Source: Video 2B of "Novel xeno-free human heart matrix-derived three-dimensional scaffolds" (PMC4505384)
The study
The authors decellularise human heart tissue, form its extracellular matrix (ECM) into porous 3D scaffolds using a dissolvable polymer template, seed them with human cardiac cells, and examine how the cells behave inside.

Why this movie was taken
It is part of the functional description of scaffolds seeded with iCell human iPSC-derived cardiomyocytes. Scaffolds for these cells were punched to 3 mm diameter, about 0.3 mm thick, with pores made using salt grains under 250 µm. The cells carry red fluorescent protein under the Myh6 promoter, but this view appears to be brightfield, so no marker is read out. The shared caption lists a brightfield and an autofluorescence version; this file is taken as brightfield from the frames and the figure legend order. Single panel; no drug treatment is stated. The caption gives a 10X objective. No clock or scale bar; culture day and frame interval are not stated for this file.

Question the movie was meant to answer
Does the seeded scaffold move over time, and if so, where, how regularly, and how do its different regions compare?

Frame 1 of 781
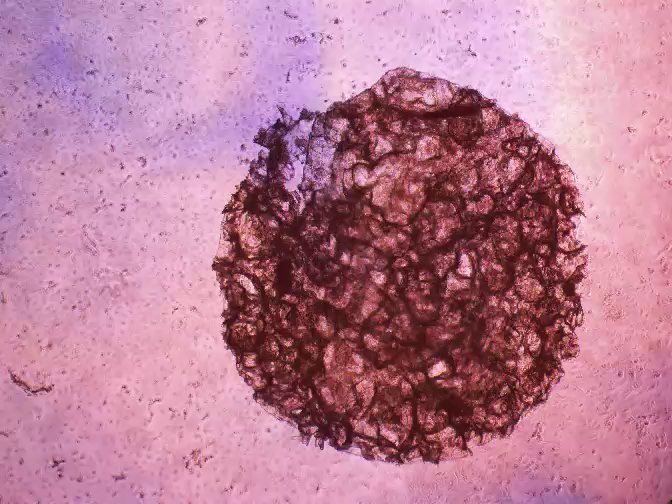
Human heart ECM, stripped of its original cells, here forms a thin porous disc meant to house iPSC-derived cardiomyocytes. Dense matrix walls absorb and scatter the light, while the paler compartments between them are pores left where salt grains dissolved; the matrix is nearly continuous across the disc but torn or thinned at one edge, where a ragged flap is joined by sparse material. Individual cardiomyocytes cannot be told apart from matrix in this unlabelled view, and the small particles scattered on the dish around the disc are probably loose cells and debris.

In other cultures, iPSC cardiomyocytes fire spontaneously: each action potential admits calcium, which releases more from the sarcoplasmic reticulum and lets myosin pull on actin. Gap junctions pass the excitation to neighbours, and integrin adhesions transmit the force to the matrix. A soft, porous wall should therefore be tugged with each beat and recoil elastically afterwards.

The movie tests whether enough cells have attached and coupled to move the scaffold, and whether regions contract together or as separate islands. One still cannot show whether the disc is relaxed or mid-beat, so this frame serves only as the reference shape; the weakly tethered flap and thin rim would probably yield most easily.

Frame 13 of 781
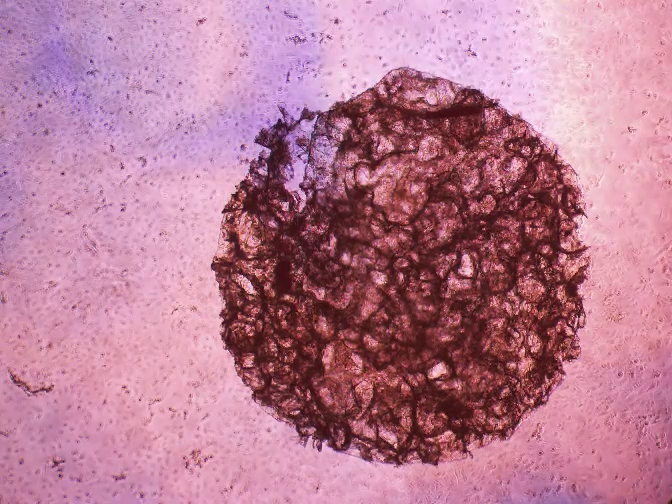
The scaffold is relaxing from a contraction that was near its peak in frame 1. Its matrix, shortened by about 1.7% in area, re-expands to half within five or six frames and is almost at rest by frame 13, while particles on the dish stay put, so this is deformation of the disc rather than stage drift. This is the time course expected if cardiomyocytes pump calcium back into the sarcoplasmic reticulum, myosin releases actin, and the compressed matrix walls spring back.

The rim opposite the torn flap moves furthest outward, by a little under 1% of the disc's width, and the edge opposite the bulge moves nearly as far. The flap swings back about half as much, in the same direction as that rim, so tissue from most sides had been drawn toward a nearly still spot just inside the flap. Strong cells at that spot, or attachment there, could hold it. One recoil cannot establish rhythm, and passive settling remains possible until the disc draws inward again.

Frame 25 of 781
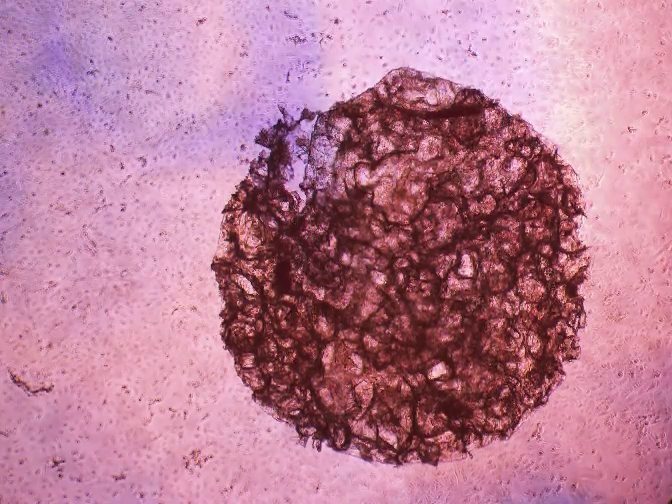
The scaffold stays at rest in its wider shape. Its rim, the inner pore walls and the torn flap all keep their positions, with no inward pull larger than frame-to-frame flicker. This fits a pause between beats. In other iPSC-cardiomyocyte cultures, cytosolic calcium stays low in this phase, so few crossbridges form, while pacemaker currents and spontaneous calcium release slowly bring the membrane back toward threshold. The cells here are probably doing the same, but an unlabelled view shows only the mechanical result.

The stillness also suggests that no separate island of cells is beating strongly enough to move its piece of matrix while the rest is quiet, although weak twitches could be lost in the stiff, dense walls. The earlier outward movement has stopped rather than continuing as a slow creep, which favours recoil to a resting shape. One-off settling would look the same, so the beat interpretation still needs an inward pull.

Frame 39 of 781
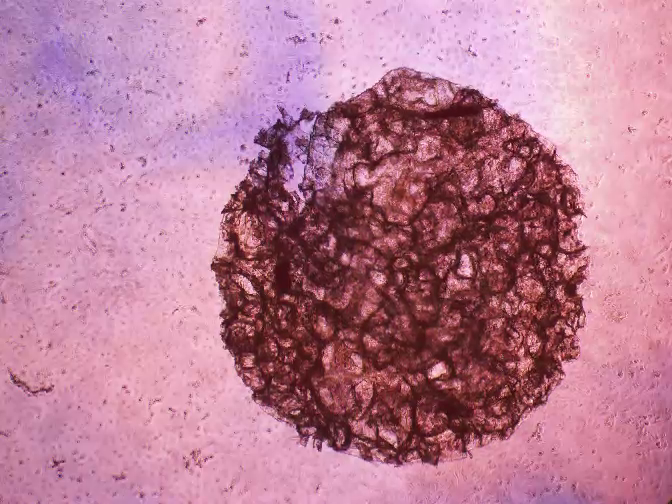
The cardiomyocytes start a new contraction in the last two or three frames of this interval. Until about frame 37 the scaffold holds its resting shape, so its diastole has lasted some twenty frames since the recoil ended. By frame 39 the matrix has already shortened by about 0.5% in area, roughly a third of the way to the shape seen in frame 1, and the disc is converging on the nearly still spot inside the flap. An inward pull that follows a recoil cannot be settling, so the scaffold is beating.

The abrupt start across widely separated parts fits an action potential spreading through gap junctions, with calcium release engaging crossbridges almost together; brightfield shows only the resulting movement. The edge patch beside the flap is slightly further along (about 0.7%) than the rest. That hints that excitation may begin on the flap side, but a difference this small in one frame is only suggestive. Without a frame interval, the pause cannot be turned into a beating rate.

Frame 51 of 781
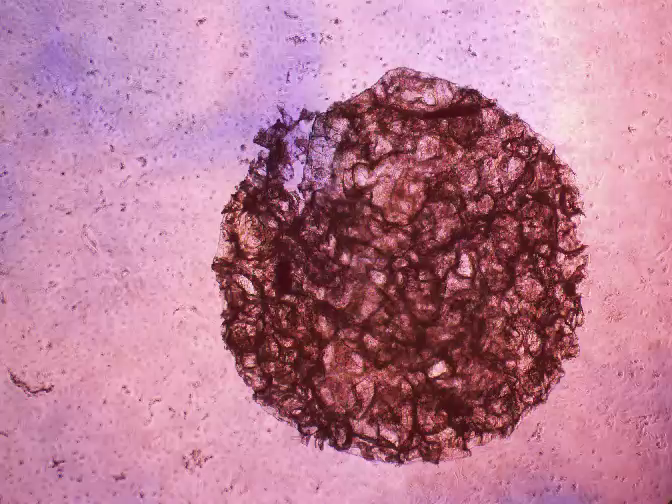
The cardiomyocytes complete their contraction and begin to let go. The matrix shortens from about 0.5% to 1.6% in area within six frames, holds that shape from about frame 45 to 49, and is re-expanding by frame 51. In cardiac muscle generally, a fast rise and short plateau reflect synchronous calcium release followed by calcium reuptake; the same is probably happening here.

The rim opposite the flap, the bulged edge and the edge opposite the bulge all draw toward the nearly still spot inside the flap, and the flap itself is pulled the same way as that rim, about half as far. The central pores move less because they lie nearer the spot where the pulls meet. All these parts rise together to within about a frame, which fits electrically coupled cells rather than independent islands.

The shortening is smooth from frame to frame and far larger than the flicker, while the dish stays still, so image refresh does not explain it. The interval from the contraction caught in frame 1 is about 46 frames.

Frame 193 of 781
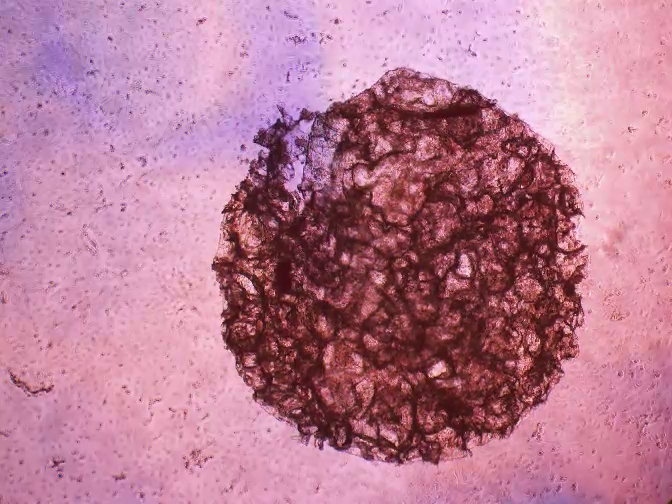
The scaffold is beating steadily. After the contraction near frame 47 relaxes, the cardiomyocytes contract the whole disc near frames 97, 145 and 191, so frame 193 is caught close to peak. The intervals are about 50, 48 and 46 frames. Every beat has nearly the same size, about 1.6% of the area, which suggests that a similar number of cells is recruited each time and that none is tiring.

Each contraction rises in four to five frames and relaxes over six to ten, followed by a rest of about twenty-five frames. Slower relaxation than rise is usual for cardiac muscle, because calcium is released faster than it is pumped away. Between beats the pacemaker cells are probably depolarising slowly toward threshold.

Motion again converges on the spot inside the flap. The edge patch beside the flap starts about half a frame ahead of the rest in each of these beats. The lead is shorter than the sampling and therefore tentative, but its repetition suggests pacing from the flap side. The disc returns to its resting shape every time, so the matrix deforms elastically.

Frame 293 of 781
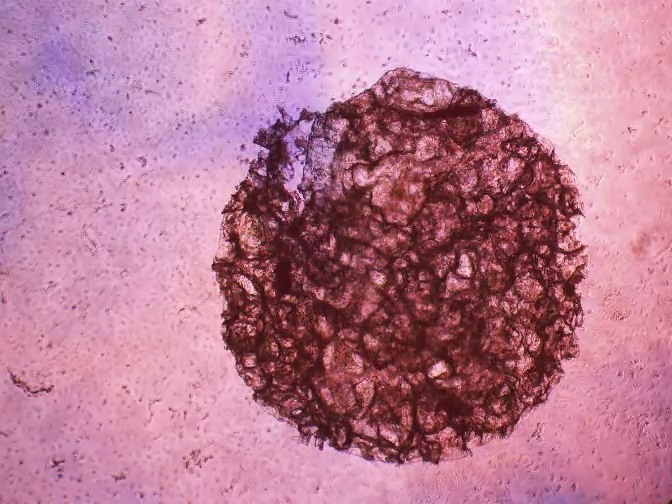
The cardiomyocytes relax from the beat at frame 191, contract the whole disc again near 233, rest, and contract once more, so that frame 293 shows the disc near its smallest. Both contractions shorten the matrix by about 1.6% in area, as before, so force per beat is holding steady.

The timing is less steady. The beat at 233 comes early, about 43 frames after the last, and the next one takes about 58. A shorter cycle followed by a long pause would fit a pacemaker that fired early and then recovered slowly, or control passing from one group of cells to another; the movement alone cannot tell these apart.

The edge patch beside the flap starts about one frame before the rest of the disc at 233 and relaxes about two frames earlier, continuing its small lead, but at 291 it no longer leads. That favours a change in where the beat begins, though the difference is only about one sampling step. The pores return to their resting form between beats, with no lasting compaction.

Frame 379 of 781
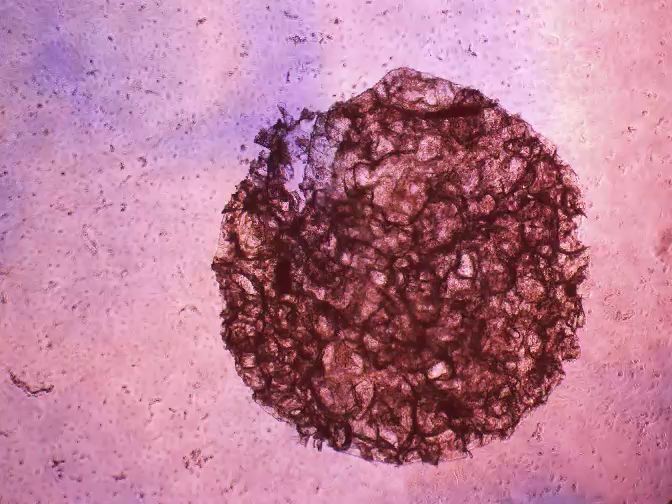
A local group of cardiomyocytes now beats without the rest of the disc. The whole scaffold first relaxes from the beat at 291, then contracts again near 328, only about 36 frames later. Near 365 the edge patch beside the flap contracts alone, by about 0.9% in area, while the main disc stays within a tenth of a percent of rest. It tows the remaining matrix slightly toward itself almost as a rigid sheet. By frame 379 the whole disc is starting its next contraction, about two-fifths complete.

The flap-side cells must therefore be able to fire on their own, and on this occasion their excitation probably failed to reach the rest. Weak gap-junction coupling at the edge of the patch, or neighbours still refractory, could block it. The early full beat at 328 may have come from the same focus with conduction intact, but the patch shows no lead in that beat.

The two regions share one matrix, so a local pull moves passive tissue; displacement alone would have hidden which part contracted. The main disc's pause of about 59 frames between whole-disc beats shows that the local beat did not trigger it.

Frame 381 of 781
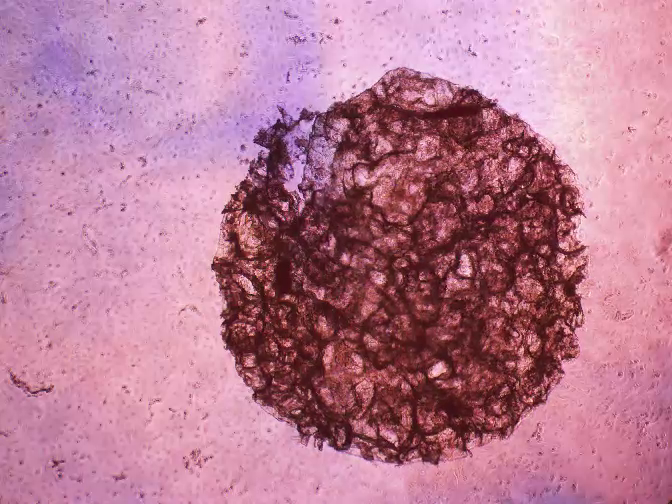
The cardiomyocytes are in the steep rise of a whole-disc contraction. Between these two sampled frames the main disc goes from about two-fifths to three-quarters of its full shortening, with the rim opposite the flap moving inward and the dish holding still. Such a rapid gain across separate regions fits crossbridges engaging almost together after a spreading action potential.

The edge patch beside the flap now lags, at about half of its usual shortening. It finished its own local contraction only a few frames ago, so its cells are probably still recovering: in cardiac muscle, membrane channels and calcium release both need time to become available again. The delay therefore supports the reading that the patch fired separately. It also suggests that this beat started elsewhere in the disc and reached the patch late, although brightfield cannot show the electrical wave.

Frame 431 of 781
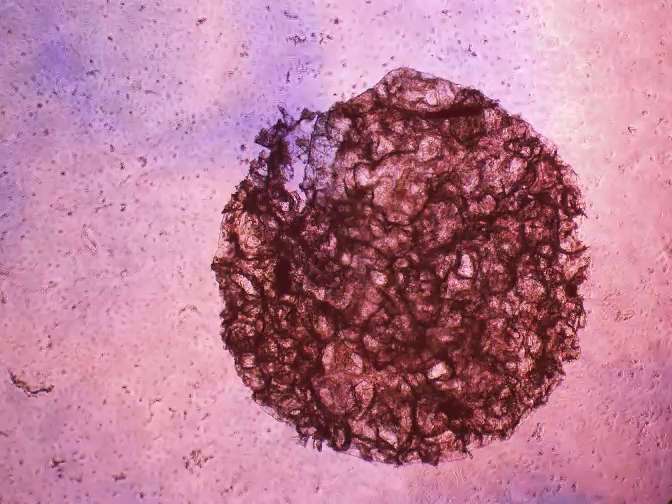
The whole disc completes its contraction, peaking near frame 387 at about 1.7% of its area, then recoils by about frame 400. It rests for nearly thirty frames, and at frame 431 the next contraction has just begun. The peak is as large as before the local beat, so the long pause neither strengthened nor weakened the cells' pull visibly.

The rim opposite the flap and the bulged edge travel furthest, and the flap follows at about half that distance in the same direction. The spot inside the flap hardly moves, although the matrix around it shortens by as much as anywhere, so its stillness does not mean few cells are there. Pulls from several sides meet and balance at that spot; an attachment to the dish nearby may add to this.

The edge patch beside the flap stays quiet during this rest, so its separate firing is not constant. Calcium reuptake followed by elastic recoil of the walls would explain the return to the same resting shape.

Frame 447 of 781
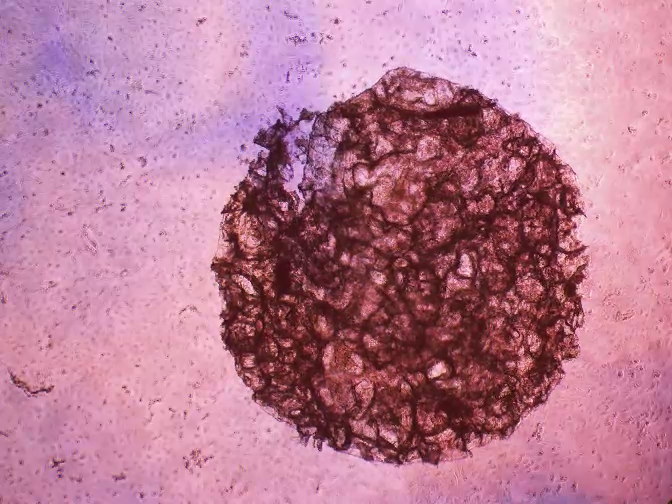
The cardiomyocytes contract the whole disc and are already releasing it. Shortening rises from its start at frame 431 to a peak of about 1.7% in area near 441, and by frame 447 more than half of it has been given back. The sequence fits synchronous calcium release followed by reuptake, with the matrix walls springing back as crossbridges detach.

The beat follows the last whole-disc one by about 54 frames, and its rise and relaxation are no slower than before, so there is no sign of prolonged tension. The edge patch beside the flap shortens along with the rest and as strongly, within about half a frame, so coupling between the two regions is intact for this beat. Whatever isolated the patch earlier was therefore temporary, as expected if its neighbours had been refractory or the junctions were only marginally able to pass excitation.

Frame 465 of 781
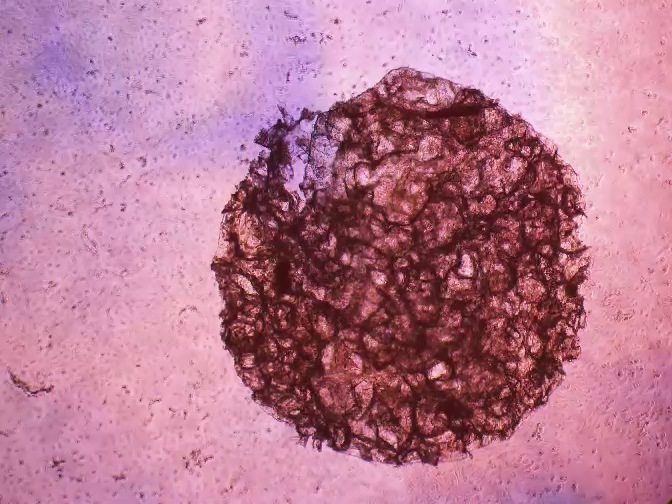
The cardiomyocytes finish relaxing and the scaffold returns to rest. The remaining shortening of about 0.7% disappears by about frame 455, after which the main disc and the edge patch beside the flap both stay at their resting shape to frame 465. Calcium reuptake has probably lowered cytosolic calcium enough for crossbridges to detach, and the compressed walls have given back their stored elastic energy.

The recoil takes seven or eight frames, as in earlier beats, so relaxation is not slowing. The disc regains the same area it had at previous rests, which argues against progressive compaction: the cells deform the matrix reversibly with each beat. In the quiet phase now beginning, pacemaker currents are probably carrying some cells slowly back toward threshold; in other iPSC-derived pacemaker cardiomyocytes the funny current contributes to this slow depolarisation (PMC8245366).

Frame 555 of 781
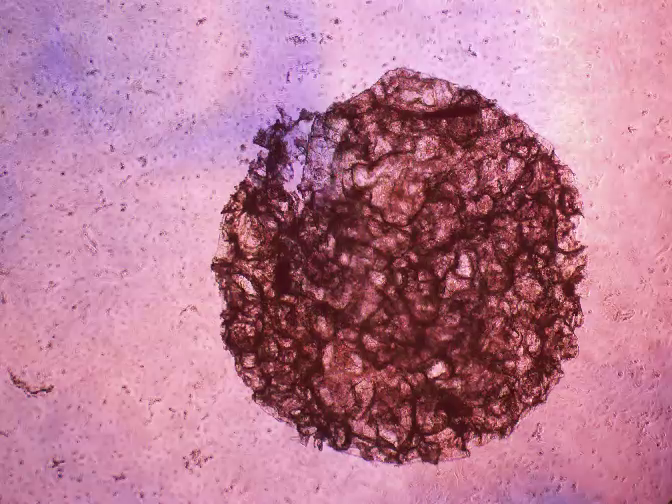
The edge patch beside the flap again beats alone, then the whole disc beats twice. From about frame 467 to 485 the patch shortens by about 0.9% in area while the main disc stays at rest and is merely towed a little toward it. The whole disc then contracts near 497 and near 552, so frame 555 shows it just past its peak and relaxing.

The local beat comes about 34 frames after the last whole-disc beat and 22 before the next, almost the same timing as the earlier one near 365. This repetition points to one focus with its own tendency to fire early, whose excitation does not always escape into the rest. The main rhythm passes over it with intervals of about 57 and 54 frames, so the local beat probably did not reset the main pacemaker.

In the contraction at 497 the patch starts one to two frames late, as expected if it was still recovering. By 552 it is in step again and fully strong. Coupling therefore seems marginal rather than absent, although only calcium or voltage imaging could show the block itself.

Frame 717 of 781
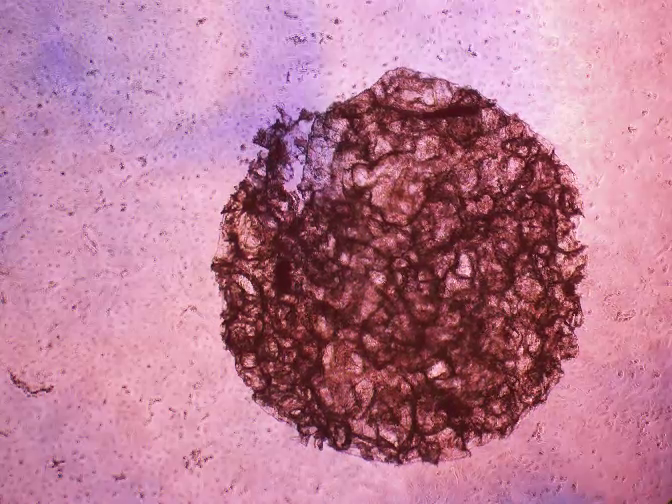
The cardiomyocytes now beat in a steady, whole-disc rhythm. The contraction near 552 relaxes by about frame 565, and others follow near 607, 660 and 714; frame 717 shows the last of these just past its peak. The intervals are 55, 53 and 54 frames, more even and somewhat longer than the 43 to 50 of the first few beats. One group of pacemaker cells probably leads throughout, at a slower rate than the cells that led earlier.

The edge patch beside the flap shortens with the rest in every beat and does not fire between them. It no longer shows its early lead. A patch captured by each wave from elsewhere would be reset before it could fire, so the quiet pauses fit entrainment, but the movement cannot prove it.

Each beat still shortens the matrix by about 1.6% in area. The disc returns to the same rest area each time and the tear is no wider, so neither fatigue nor lasting remodelling has appeared.

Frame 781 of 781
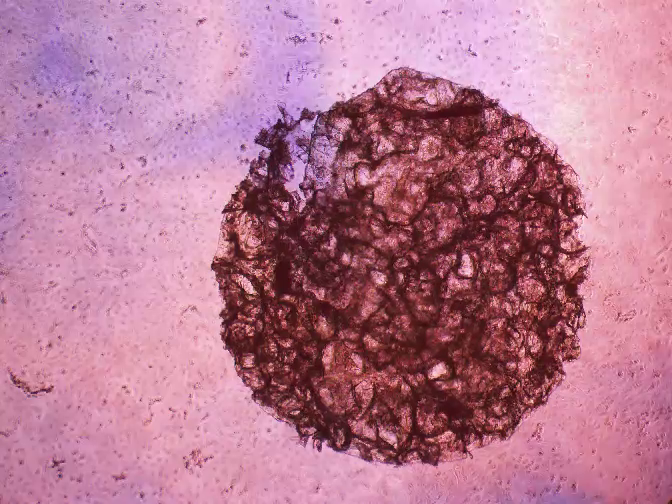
The cardiomyocytes complete one more whole-disc beat before the movie ends. The contraction near 714 relaxes by about frame 727, the disc rests for some thirty frames, and a new one rises from about 758 to a peak near 767. By frame 781 it has almost fully recoiled. The interval of 54 frames matches the previous ones, so the late rhythm is steady, and the 1.6% shortening shows no loss of force.

Across the movie the cells therefore deform the scaffold repeatedly and reversibly. The rim opposite the flap and the bulged edge travel furthest, but the matrix shortens most toward the edge opposite the bulge and the rim opposite the flap, about 2% in area, and least near the bulged edge, under 1%. Uneven cell density or wall stiffness could cause this difference.

The regions usually contract together, as expected of coupled cells, yet the patch beside the flap fired alone twice. So the disc holds one dominant beating population and at least one focus that can act separately. The pores recover their form after each beat, so the matrix behaves elastically.

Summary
IPSC-derived cardiomyocytes seeded in decellularised heart matrix contract the porous disc again and again, and its walls spring back each time. Known cardiac physiology supplies the likely cause: spontaneous action potentials, calcium rise, crossbridge pulling and calcium reuptake. Brightfield shows only the movement.

Frame 1 catches one contraction; fifteen more whole-disc beats peak near frames 47, 97, 145, 191, 233, 291, 328, 387, 441, 497, 552, 607, 660, 714 and 767. Each shortens the matrix by about 1.6% in area, rises in four to six frames, relaxes over six to ten and lasts about twenty-two in all. The dish stays still, and the disc regains the same rest area, so the deformation is elastic, with no visible compaction or fatigue. Twice, near frames 365 and 475, an edge patch beside the torn flap contracts alone, by about 0.9%, while the rest of the disc is only towed along.

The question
The movie answers it well, except for true rate. The scaffold clearly moves. Whole-disc intervals are about 43–50 frames up to 233, then 58, 36 and 59, then a steady 53–57. No frame interval is given, so these cannot become beats per minute.

Most regions move together: the main parts start within about half a frame of one another. In control iPSC-cardiomyocyte layers excitation travels about 9–11 cm/s (PMC7844414), which would cross a 3 mm disc in roughly 30 ms, so near-simultaneous movement is expected of coupled cells. The rim opposite the flap and the bulged edge travel furthest, just under 1% of the disc's width; the flap travels about half as far, and a spot just inside it stays nearly still because the pulls converge there. Local shortening is greatest toward the edge opposite the bulge and the rim opposite the flap (about 2%) and least near the bulged edge (about 0.8%). The flap-side patch is the exception to full synchrony.

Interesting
1. The flap-side patch can beat independently. Its two solitary beats come 34–38 frames after a whole-disc beat and about 22 before the next, and it then joins that next beat late. The events are certain; the likely cause, an early-firing focus whose excitation is blocked at its border, is a guess. In the companion autofluorescence movie of what appears to be the same scaffold, this side beats only with the rest. Test: optical mapping of voltage or calcium across the patch border, with gap-junction block.

2. The lead may have changed place. In the five beats from 47 to 233 the patch starts 0.4–1.1 frames ahead of the disc; from 291 on it no longer does, and the rhythm settles at a slower 53–57 frames. The slowing is certain, the lead tentative because it is shorter than the sampling step. A faster flap-side pacemaker may have lost control to a slower one; cooling on the stage could also slow the rhythm. Test: faster imaging at controlled temperature.

3. The whole-disc beat at 328 is premature, 36 frames after the last, close to the timing of the solitary patch beats. It may be the same focus firing with conduction intact, although the patch does not visibly lead it. Test: pace the patch locally at varied delays and see when the beat spreads.

